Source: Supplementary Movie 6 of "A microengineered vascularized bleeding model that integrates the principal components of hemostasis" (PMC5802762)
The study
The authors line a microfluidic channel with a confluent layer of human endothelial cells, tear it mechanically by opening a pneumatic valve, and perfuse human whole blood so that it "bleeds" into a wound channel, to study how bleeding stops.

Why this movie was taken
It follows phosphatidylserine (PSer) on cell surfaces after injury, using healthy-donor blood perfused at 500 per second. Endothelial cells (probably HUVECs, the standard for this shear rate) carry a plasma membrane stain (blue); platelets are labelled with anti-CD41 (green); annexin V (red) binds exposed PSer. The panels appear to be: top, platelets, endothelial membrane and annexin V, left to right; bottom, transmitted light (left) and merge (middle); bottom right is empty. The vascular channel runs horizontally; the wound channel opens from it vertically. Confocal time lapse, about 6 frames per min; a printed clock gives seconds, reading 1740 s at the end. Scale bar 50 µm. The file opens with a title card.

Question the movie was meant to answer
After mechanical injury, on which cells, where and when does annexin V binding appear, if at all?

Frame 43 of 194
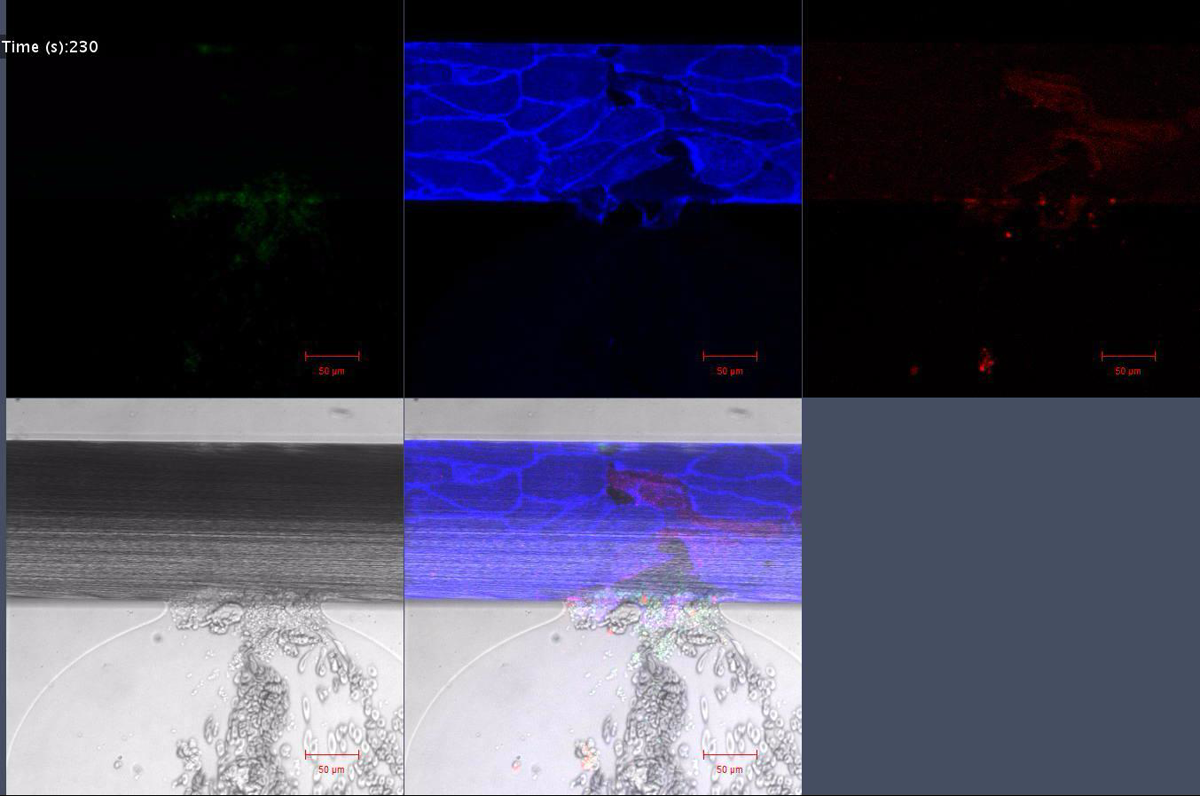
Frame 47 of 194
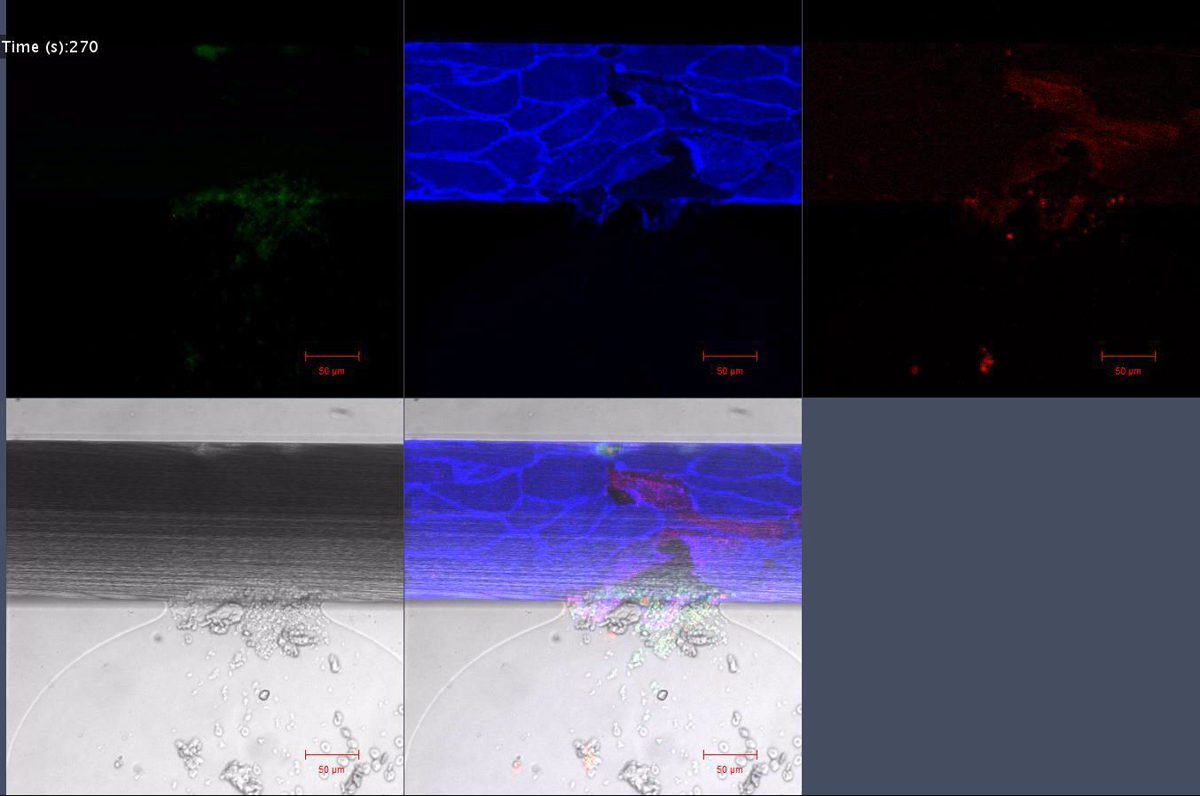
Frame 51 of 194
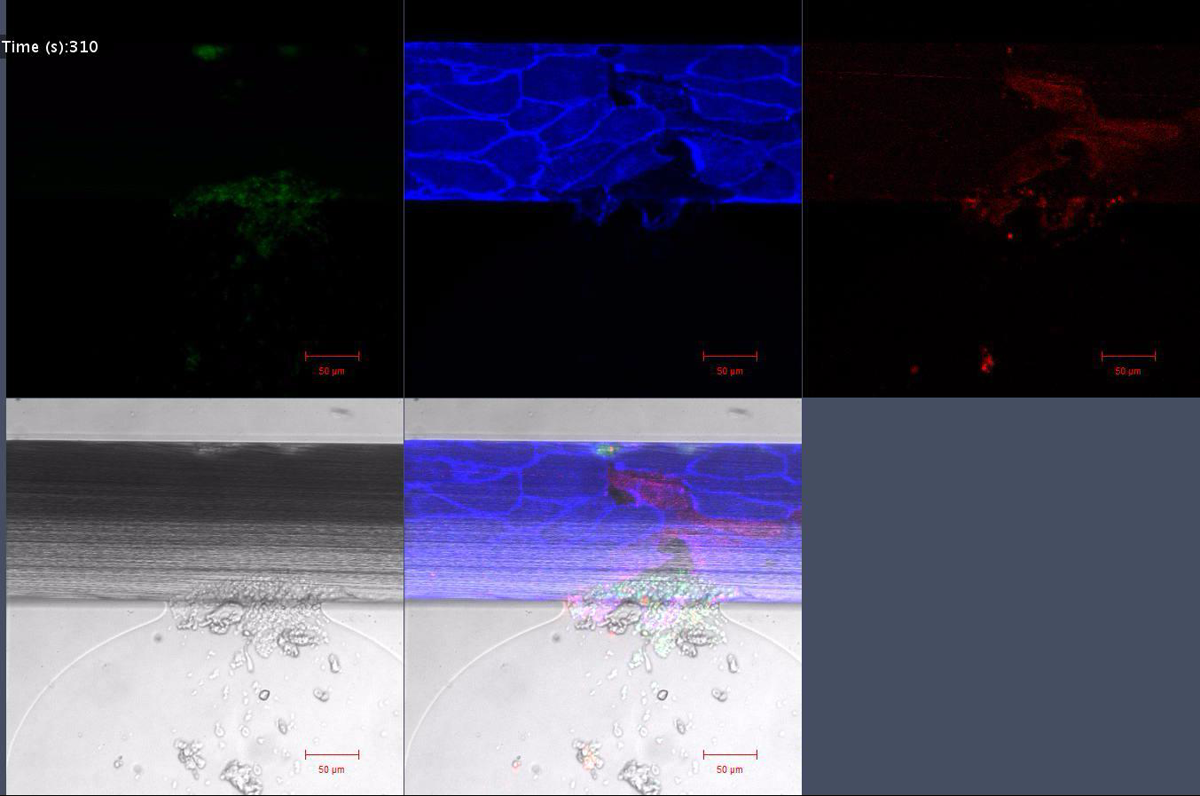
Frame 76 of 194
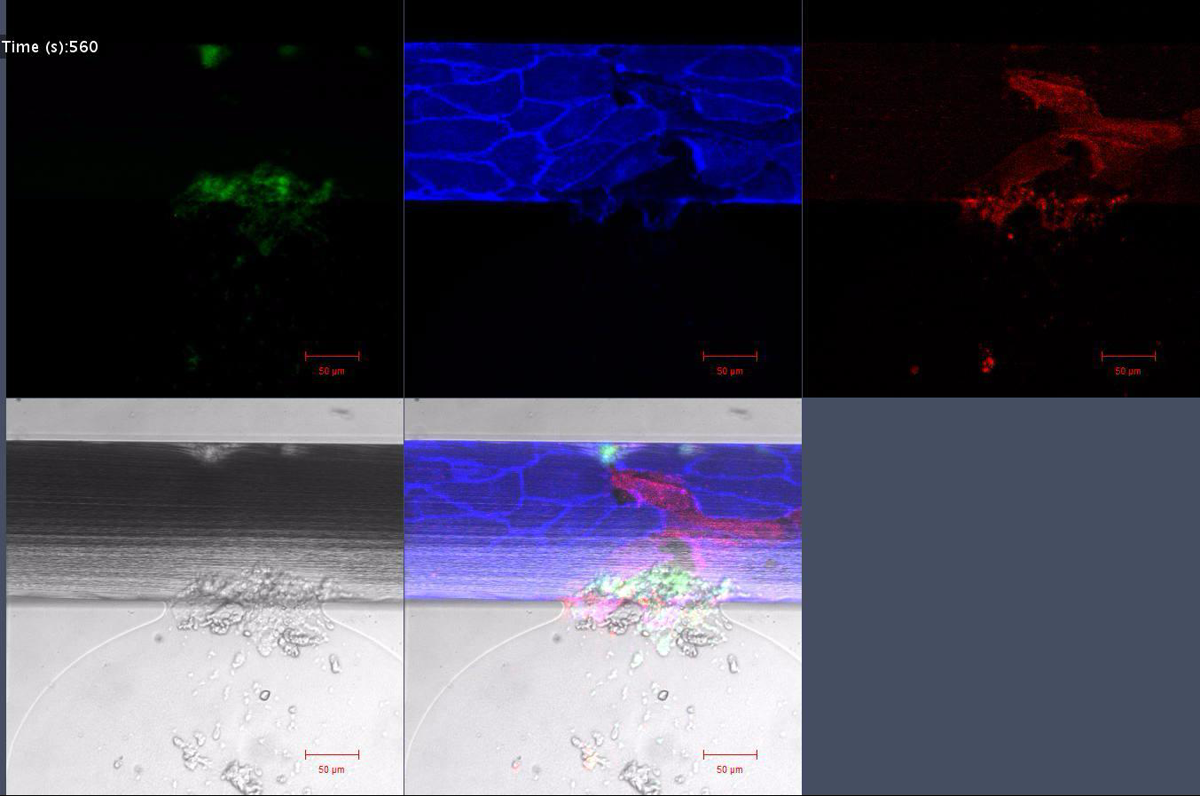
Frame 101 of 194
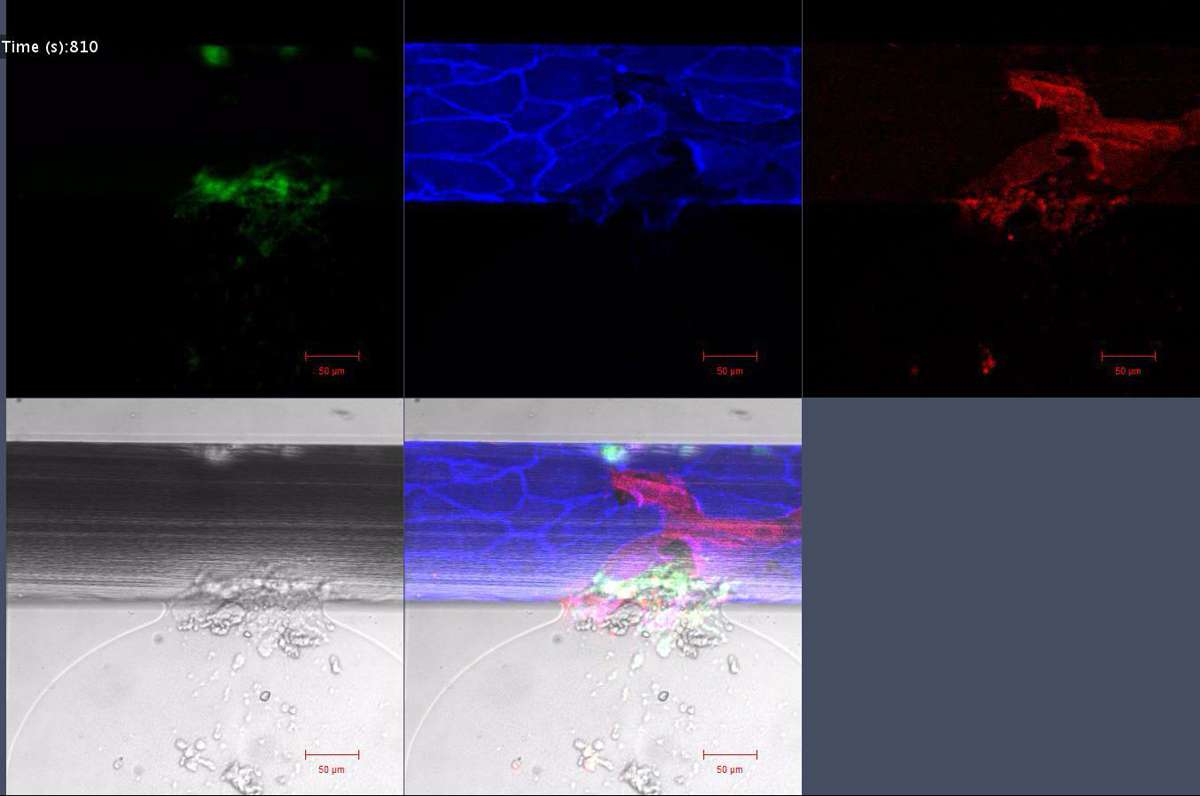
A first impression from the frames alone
Plug growth slows at about the time the last regular red-cell leak ends. The notes put the fastest luminal CD41 gain before about 480 s, then less than half that rate, while single red cells slip through until about 500 s. Residual flow through a porous plug could draw platelets onto its luminal face like a filter, so that sealing would remove its own supply. This would be a self-limiting mechanism driven by the leak. It is an inference from two coinciding times in one injury; agonist washout, burial of the wound or display saturation could do the same.

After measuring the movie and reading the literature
Plug slows near seal, leak not shown cause
In one injury, a platelet plug grew more slowly at about the time the last stray red cells got through, but the largest clot on the opposite, non-leaking wall slowed earlier after an equally long burst, and the plug kept growing after sealing, so nothing here shows that the leak was feeding it.

What is untested comes first: no film varies outlet pressure or carries a plasma tracer, so the cause of the slowing is not known, and no second healthy-blood film allows leak and luminal growth to be measured together.

What is seen, in one injury, is as the first reader described. Platelet signal on the blood-facing side of the plug rises fastest from 280 to about 460 s and then at a third of that rate. The two halves break at about 500 and 420 s, so this is a range rather than a moment. Red cells pour out until 250-270 s; afterwards escapes dwindle, with the last small cluster at 480-540 s. Clipping, drift, focus and bleaching do not account for the break.

The proposal that leak supplies the plug is not supported. The largest clot on the opposite wall, with no visible leak, slows at 360-380 s, earlier than the plug, after a fast phase of similar length (about 3 minutes). This is 1 of 3 far-wall deposits; a weak second slows briefly and then speeds up, and the third never had a burst, so it is not a rule for such clots. When the bulk of the leak ends, luminal growth rises more than fourfold instead of falling. After the last cluster of escapes, growth continues for 20 minutes and extends into pixels that had been dark, while platelet-free regions stay flat. 

The haemophilia film, the only other one in which both can be measured, slows at 840-880 s at all four thresholds while bleeding motion is about 80% of its peak; when motion recovers later, growth does not. It is different blood, motion is not flux, and motion was already declining slightly. Against a common clock, plug and far wall slow at different times in Movie 3, and Movie 2's main luminal thrombus shows no break near 500 s. The binned luminal rate does correlate with leak area (rho 0.73), but nearly as well with the far wall (0.66), and both are decaying series.

I favour a local early burst that decays, with contraction and out-of-plane growth affecting the curve; this is inference, at about 55%. A minor contribution from plasma seepage is not excluded, although the authors told reviewers that labelled albumin did not visibly leak after plug formation.

The source paper does not plot the curve, but its Discussion already states that sealing diverts flow and ends accumulation. Here accumulation slows without ceasing. Related puncture work separates capping from luminal mass. This is a modest, ordinary result: two coinciding times in one injury.

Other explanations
Leak-driven platelet supply as main cause (first reader): about 15%. For: break at 440-460 s falls in the sparse-escape period, rho 0.73. Against: growth rises as bulk leak ends, growth continues after it, an earlier decay in the largest non-leaking clot, Movie 9. Red cells do not report plasma flow, so a small residual supply is untested. 
Contraction, out-of-plane growth or plug geometry/shear shaping the curve: about 18%. For: the paper reports contraction in this model; area above grey 80 goes on rising from 182 to 624 px while area above 15 is nearly flat (2402 to 2611 px) at 480-660 s. Against: the far-wall clot also decays. Not separable in one confocal plane. 
Display scaling: about 8%; unknown gamma and single plane, but no clipping near the break and thresholded area and height flatten too. 
Bleaching, drift, focus: about 4%; the wound signal is flat and drift <=0.2 px through 540 s; later frames carry about 2 px drift.

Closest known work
Nearest, opened: PMC5802762 (source): same injury and the same general idea that sealing ends accumulation. What is left as new is only the timed luminal-versus-far-wall CD41 curve in this one injury, in which accumulation slows but does not cease. PMC8445961 (passages read): mouse jugular puncture; extravascular capping stops bleeding with a vaulted mass on the luminal side; fixed time points, no growth rates. PMC13218622 (passages read): bleeding-chip data and model of aggregation until occlusion in the injury channel; not the luminal face after sealing. PMC11236159, PMC4627739: search openings only. Searches for transthrombus permeation and side-view devices returned no direct measurement.

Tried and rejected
Withdrawn from my first draft: that the plug's fast phase outlasted the far wall's by 80-100 s (it started about 80 s later and lasted equally long); that Movie 9 falls to a third at 500 s (threshold-dependent; the robust break is 840-880 s); that far-wall thrombi as a group slow early (1 of 3 clearly). Rejected as causes: clipping, bleaching, drift and focus. Movie 5 as a replicate: same injury. Movie 1: luminal CD41 near zero in the last frame. Movie 2: 44, 33, 40, 52 units per 100 s from 300 s, no break near 500 s; Movie 3: plug slows from 300 s but far wall not until 600 s, display near ceiling. Binned leak-rate correlation in the sparse-leak window: n = 5 bins, p = 0.19, undecided.

